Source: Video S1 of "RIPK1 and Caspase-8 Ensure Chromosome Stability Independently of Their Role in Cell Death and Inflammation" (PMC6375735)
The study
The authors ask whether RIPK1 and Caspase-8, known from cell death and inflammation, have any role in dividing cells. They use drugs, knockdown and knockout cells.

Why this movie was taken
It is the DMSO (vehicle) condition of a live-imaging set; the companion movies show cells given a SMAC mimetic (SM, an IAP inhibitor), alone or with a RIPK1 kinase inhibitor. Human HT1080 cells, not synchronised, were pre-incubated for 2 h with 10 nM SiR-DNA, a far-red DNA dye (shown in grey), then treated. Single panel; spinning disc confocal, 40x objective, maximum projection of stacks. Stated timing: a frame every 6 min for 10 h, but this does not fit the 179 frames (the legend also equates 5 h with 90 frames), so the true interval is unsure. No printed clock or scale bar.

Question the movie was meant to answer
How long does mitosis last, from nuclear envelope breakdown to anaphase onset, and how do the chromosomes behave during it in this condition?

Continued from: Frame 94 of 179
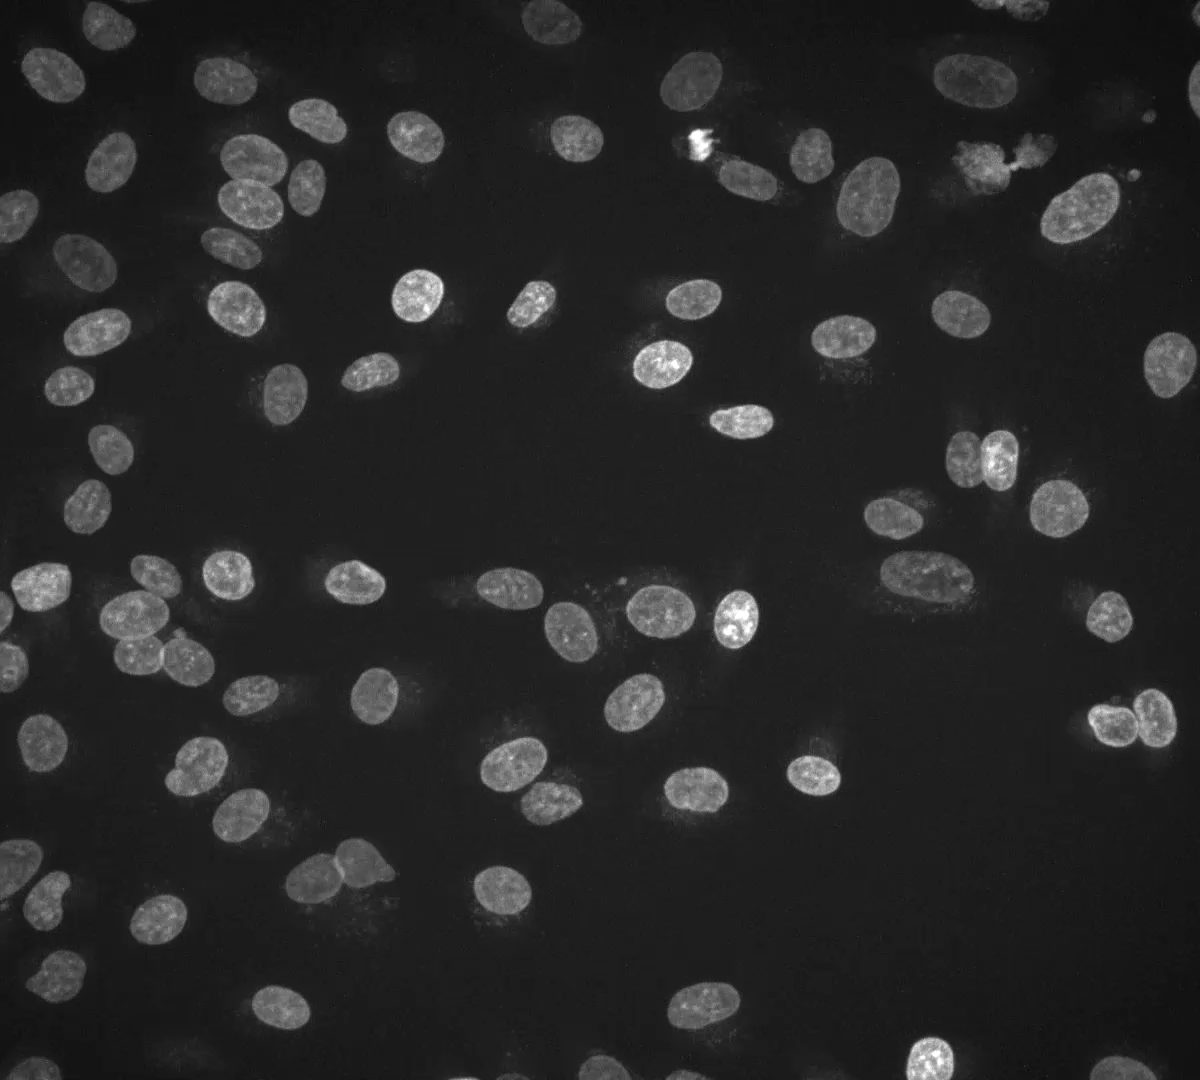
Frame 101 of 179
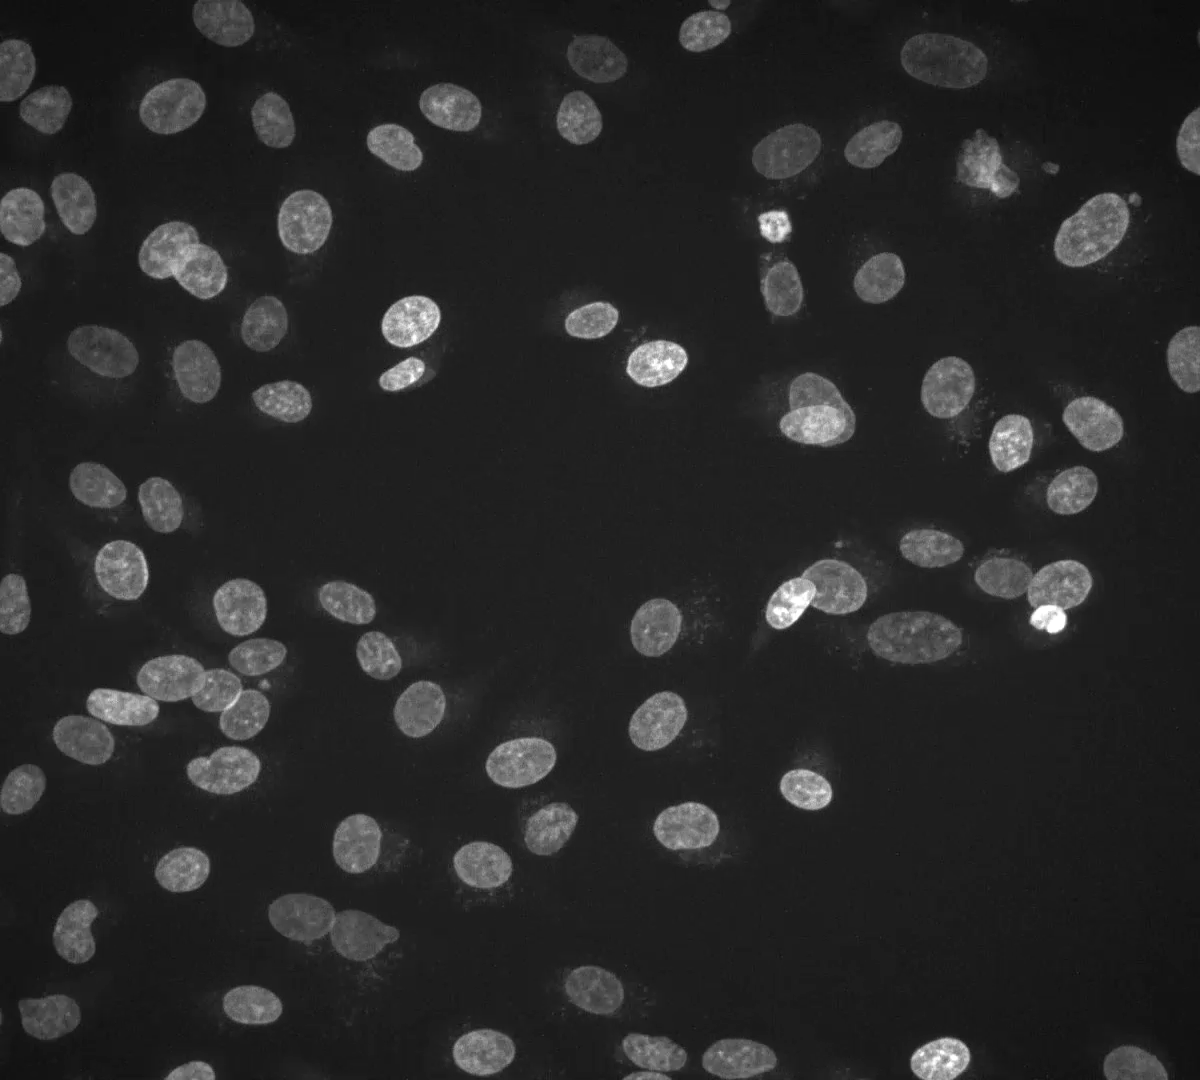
The wrinkled nucleus at the right condensed its chromatin, most likely by entering mitosis. It was folded at 94–95, small and patchy at 96, solid by 97–98, and a lobed, very bright clump beside its neighbour by 100–101. The preceding prophase-like texture and stepwise condensation favour mitosis, and no fragments have broken off. Against it, no scattered chromosomes or plate are resolved, so apoptotic pyknosis remains possible. DNA dye alone cannot say whether Caspase-8 or RIPK1 would be involved.

The upper cell stays condensed after some 20 frames. Its chromatin turned from a band into a rosette with dark gaps at 100–101, as arrested chromosomes would when the spindle tilts, which further weakens pyknosis.

The unevenly divided cell drew its two sets into one ragged, overlapping mass from about 97, with a bright spot where the bridge had joined them and a small DNA body nearby. Cytokinesis may be failing, or the halves may merely overlap in the projection. Its chromatin is still rough over 20 frames after segregation, whereas normal daughters smoothed much sooner.

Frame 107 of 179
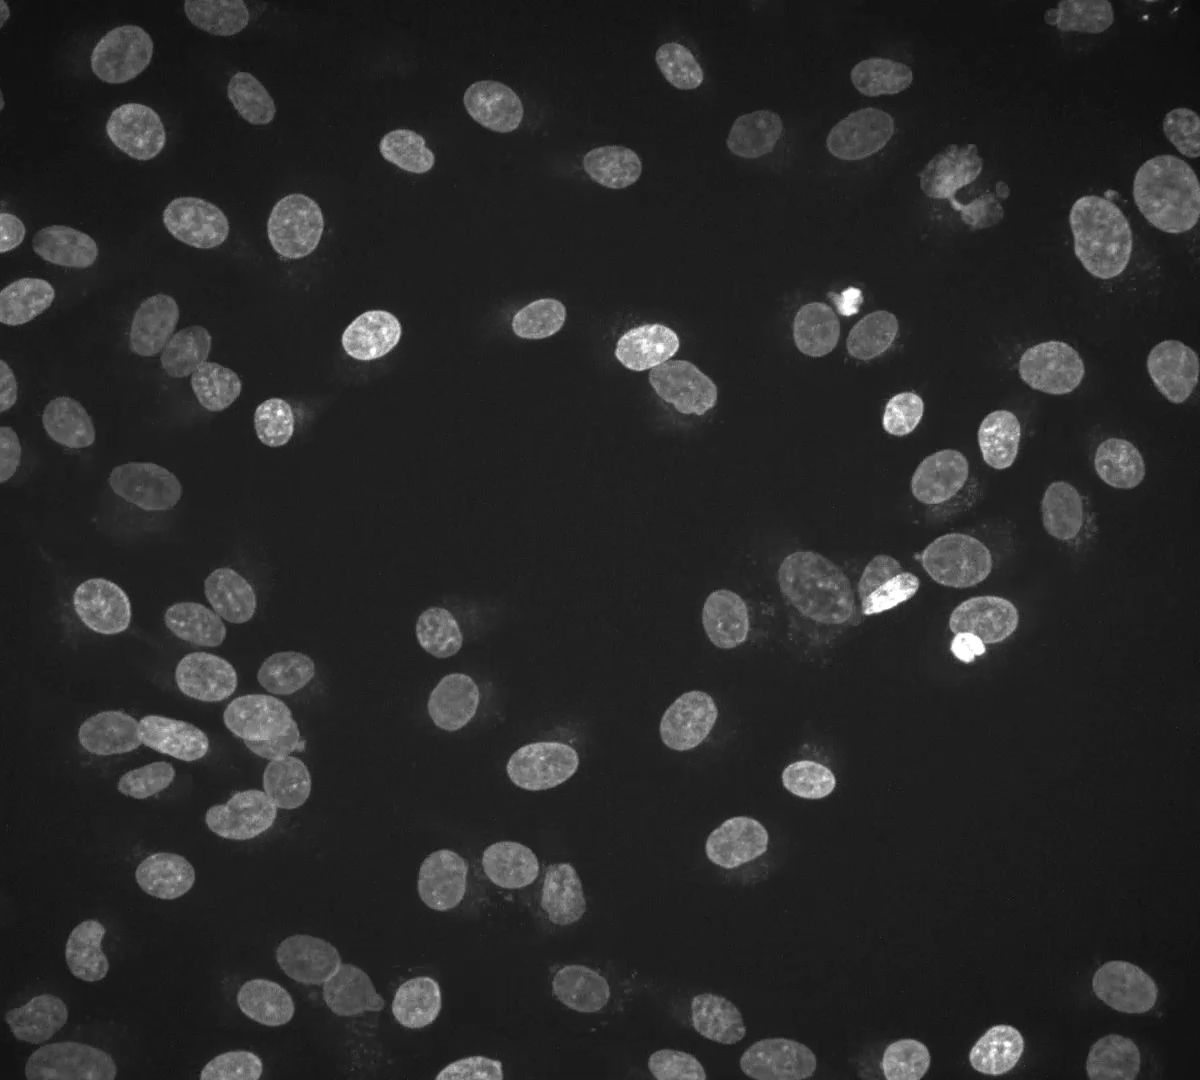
No further cell entered mitosis over these six frames; the two condensed cells stay condensed and the failed segregation reopened. The unevenly divided cell pulled its sister chromatin masses apart again: the ragged mass at frame 101 had opened by 104 into two lobes still joined by a thick DNA bridge, with a small body alongside, probably a micronucleus. Connected daughters crawling apart would fit, but so would one cell with two tethered nuclei.

The right-hand clump stays compact and overlaps its neighbour's nucleus, moving with it. A rounded mitotic cell resting on its neighbour, dead chromatin stuck to that cell or an engulfed body would all look like this. The upper clump is block-like at 103 and an edge-on band with a projecting arm at 104. It crosses over a nucleus at 105–106 and emerges without separating into two sets. Repeatedly presenting a band with arms favours arrested chromosomes over dead chromatin, though its cell boundary is unlabelled.

A bright, speckled nucleus narrowed among its neighbours from about 104, probably squeezed or tilted during migration; early death is possible.

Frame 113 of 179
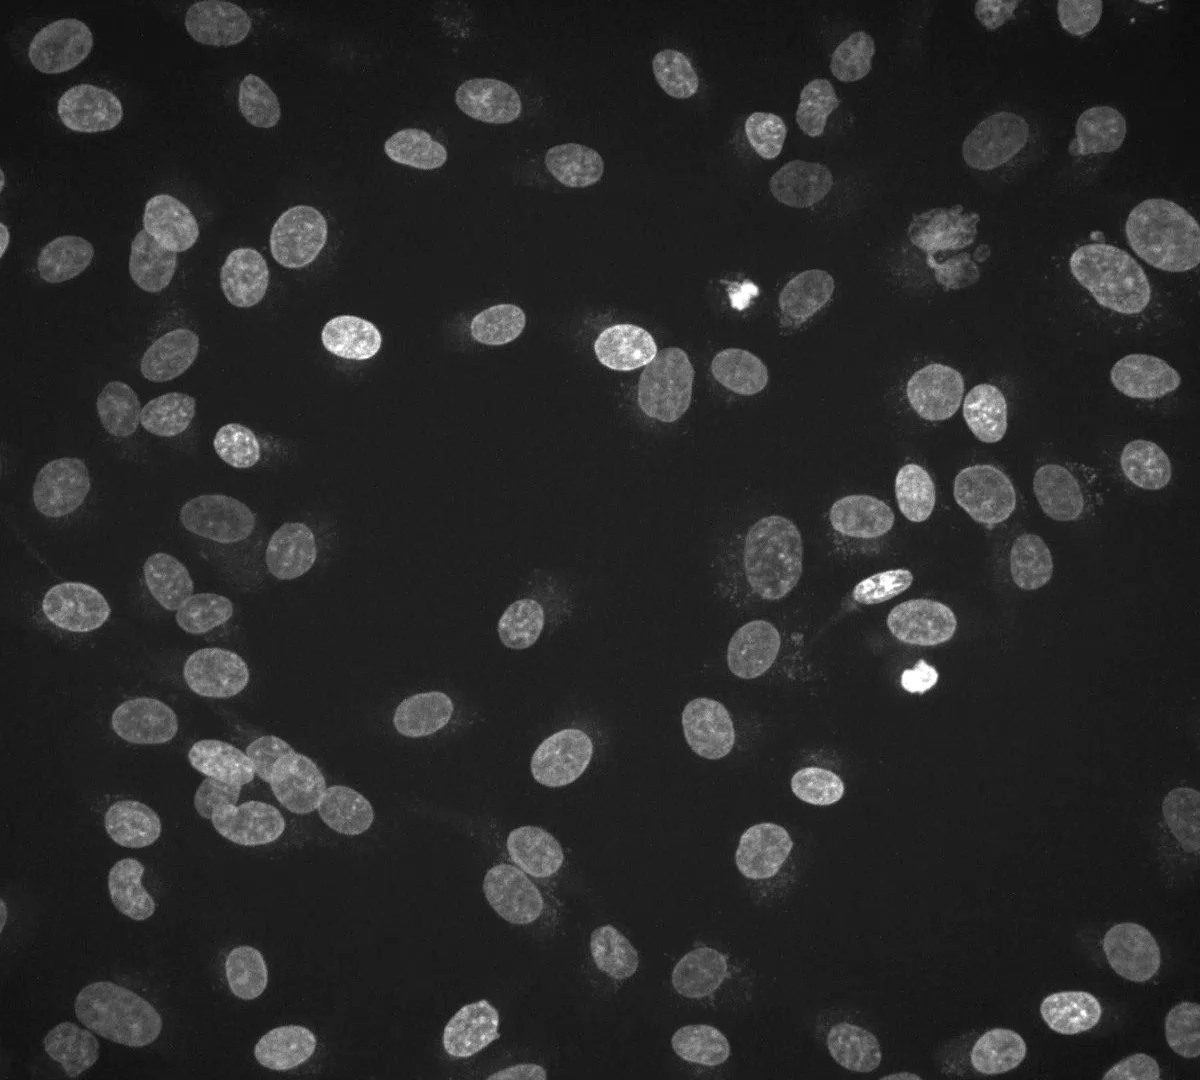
No cell entered mitosis in these six frames, and two cells remain condensed. The right-hand nucleus that condensed at 96–98 is still compact after about 15 frames, and the upper one after more than 30; normal divisions here took four to eleven. If both are mitotic, their checkpoints have stayed on, so arrest affects individual cells even though most are in interphase. The rarity of entry could be chance or a G2 delay: in other human cells SiR-Hoechst at 250 nM and above damages DNA and lowers mitotic entry (PMC5962532), but the dose here was far lower.

The right-hand clump moved clear of its neighbour's nucleus at frame 109, touched it again at 110–111, then parted. It is therefore probably not engulfed, as I had suggested. It changes between a block and a two-lobed form but has not fragmented.

The bright, speckled nucleus stayed narrow after its neighbour moved off, so squeezing alone does not explain its shape. Faint cytoplasmic signal trails from one end, suggesting an elongated, migrating cell, and the lack of collapse weakens early death.

The unevenly divided chromatin remains connected, drawing closer again but still deeply lobed over 30 frames after segregation, so its nuclei have not recovered normal shape.

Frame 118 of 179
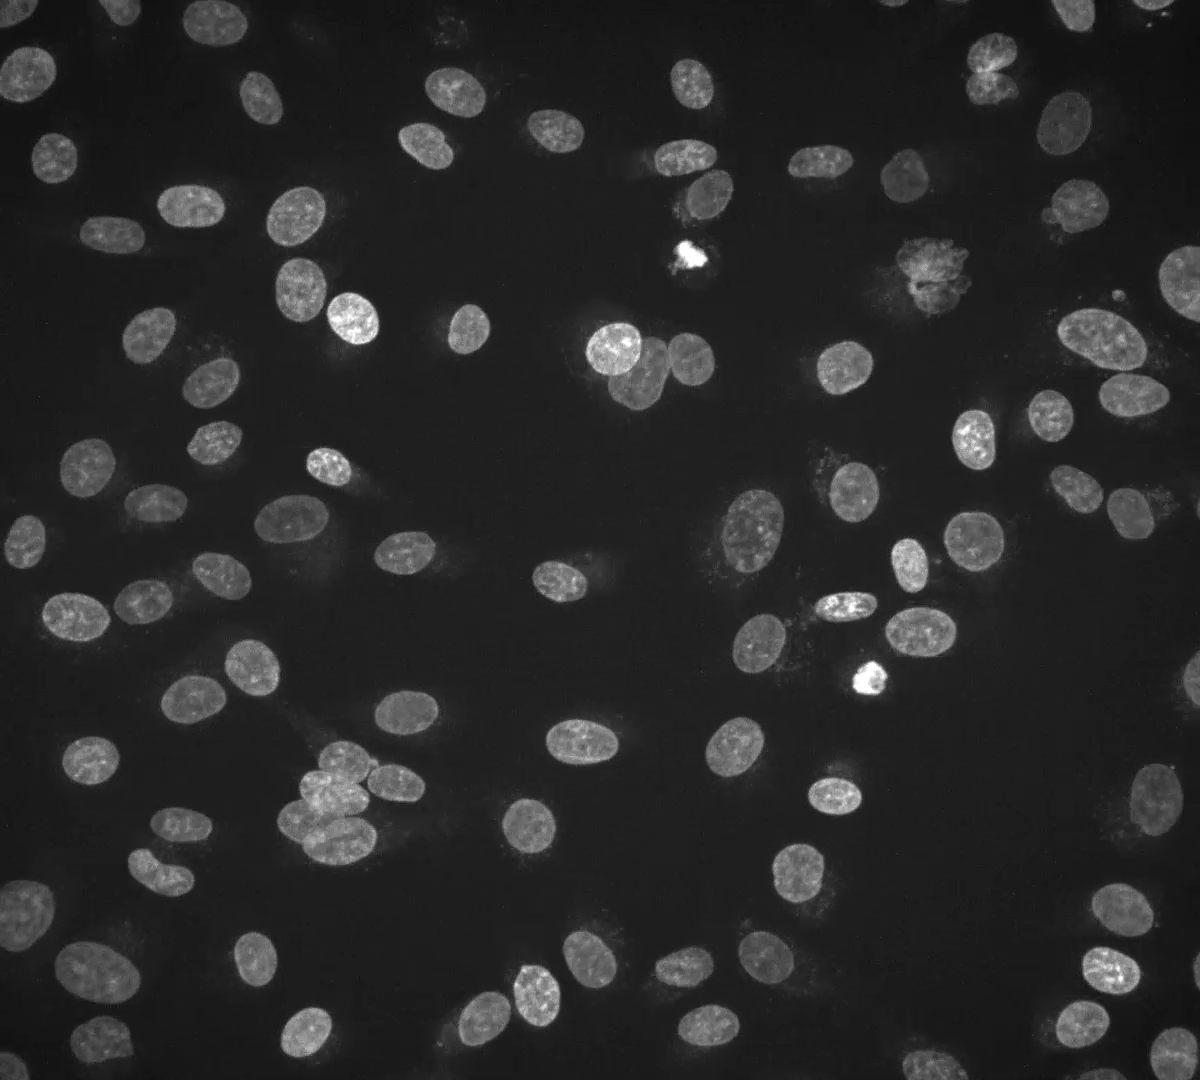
No nucleus newly condensed over these five frames, so mitotic entry stays rare, while the two condensed cells still have not segregated. The right-hand clump shows a notch and a dark hole at 116–118, as a ring of chromosomes would, and the upper one keeps irregular projections. Neither fragmented nor decondensed. Prolonged mitotic arrest fits both better than pyknosis, although no spindle or envelope marker can confirm it.

The unevenly divided chromatin folded further together, its larger, petal-like lobe now pressed against the smaller one. Nearly 40 frames after segregation it is dim and decondensed but has not rounded up, suggesting that the envelope re-formed around scattered or tethered chromosomes. A ragged two-lobed pair, joined at a narrow waist, moved in from the upper edge. It is probably the earlier bridged daughters, since it has the same streaked chromatin and bright seam and returned close to where they left, but its path off-field is unseen.

The bright, speckled nucleus advanced toward its faint cytoplasmic extension, which then faded, so this was probably a leading process, not the trailing tail I implied. Continued movement without collapse further weakens early death.

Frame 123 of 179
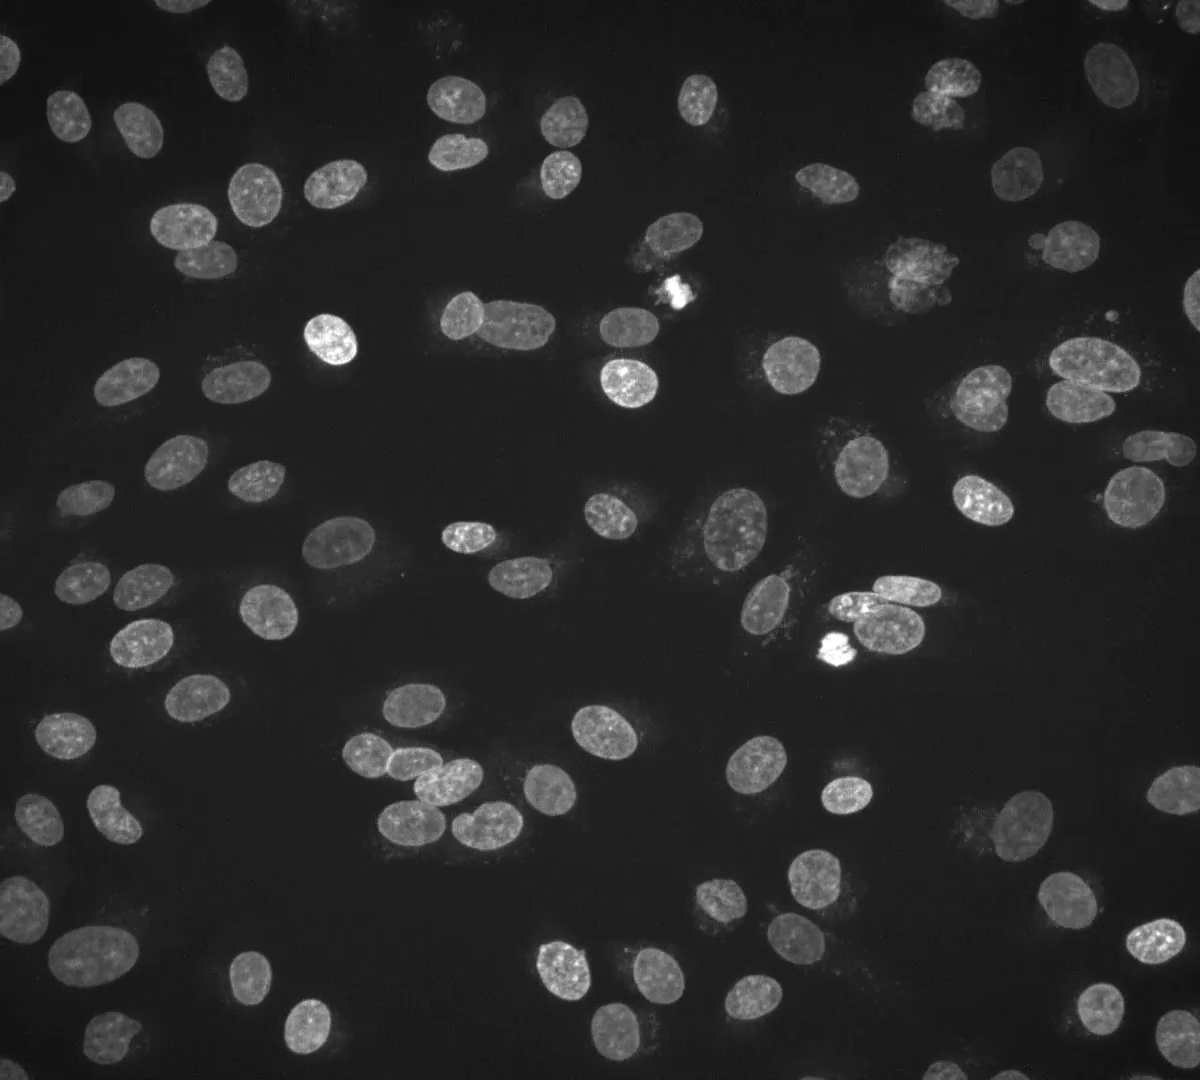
Most cells stay in interphase and keep crawling: no nucleus newly condensed and none segregated chromosomes. The large, dim central nucleus, which had overlapped a bright one, lengthened and slightly wrinkled by frame 121. It cleared that neighbour by 122 and reached a smaller nucleus beyond, so the two cells were only passing over one another. Actomyosin and microtubule forces probably dragged and stretched it. The crowded lower-left group also loosened, its nuclei separating intact.

Unresolved divisions show no repair. The unevenly divided chromatin remains a petal-lobed mass over 40 frames after segregation, and the two-lobed upper pair still meets at a narrow waist while moving as a unit.

The upper clump changed outline repeatedly, becoming cross-shaped with projections amid faint surrounding signal. These look like chromosome arms, so arrested mitosis remains the better reading, although it has made no two sets after 40 frames. The lower clump, earlier at the right, touched a neighbouring nucleus at 122 and parted again. It stays lobed and dense about 25 frames after condensing, without breaking into apoptotic fragments.

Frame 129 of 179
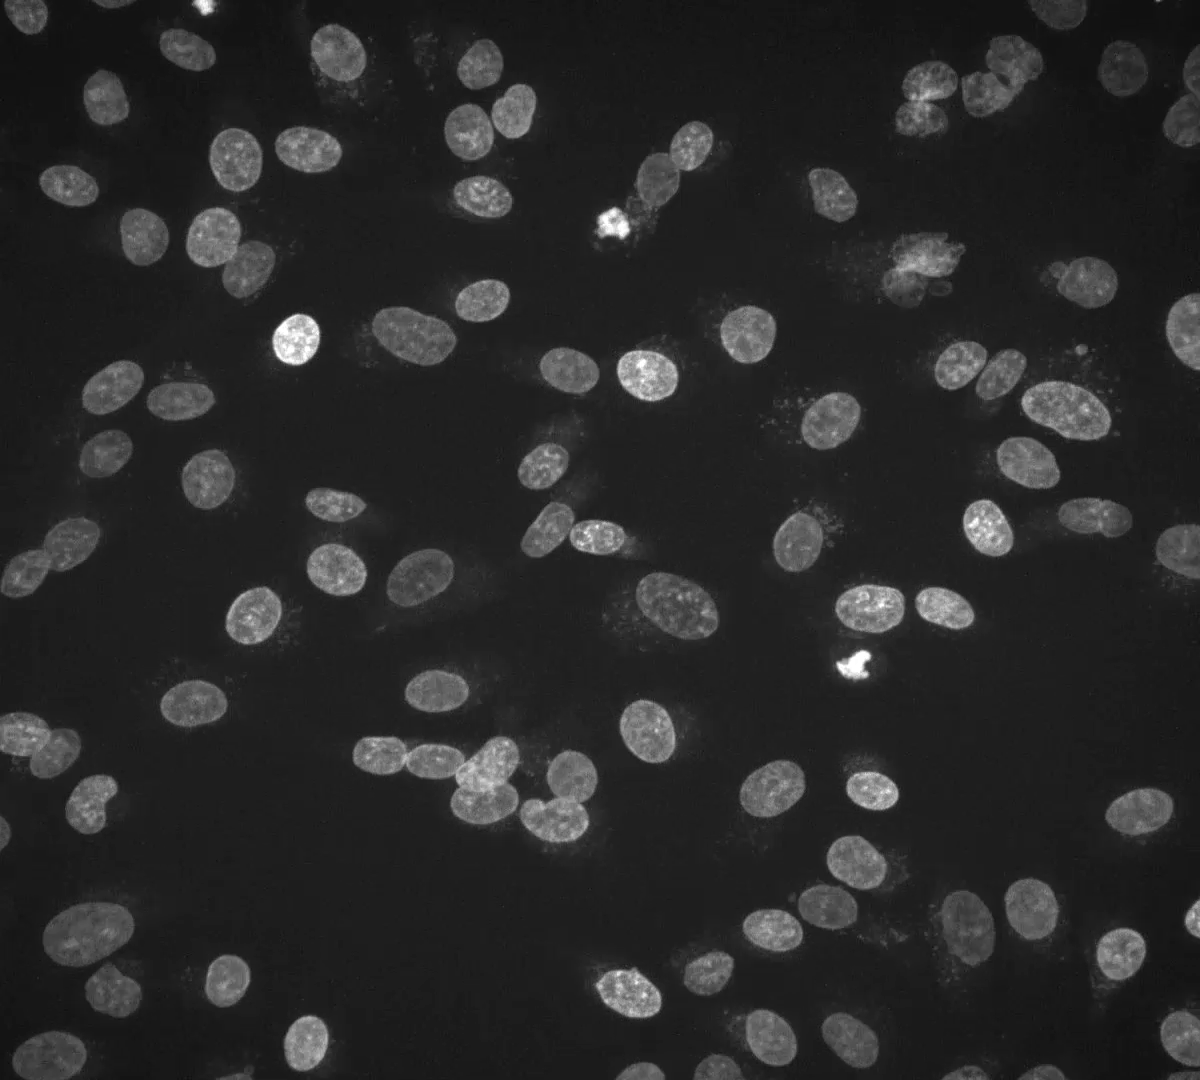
The cells continue to migrate in interphase, with no visible mitotic entry and no new death. Beside the lower clump, the narrow, bright-spotted nucleus slid over or under its larger neighbour: its bright spots can still be seen through that nucleus at 127–129. The clump itself dimmed to a faint crescent at 126, brightened over the neighbour at 127 and stood clear again by 128. It is probably one body that briefly left the imaged depth, as a rounded cell lying above or beside its neighbours could.

The upper clump followed a dim nucleus through its turns, with faint granular material between them. It shows ragged, separate-looking lobes at 126–129 and is as dense as before, so it is still condensed about 50 frames after it first appeared. A long arrest fits this; being carried on a neighbour as dead chromatin is less likely.

Fifty frames after segregation, the unevenly divided chromatin opened again into two unequal lobes with a small, micronucleus-like body alongside. Another lumpy, joined pair entered from the upper edge, suggesting further unresolved segregation, though its origin is unseen.

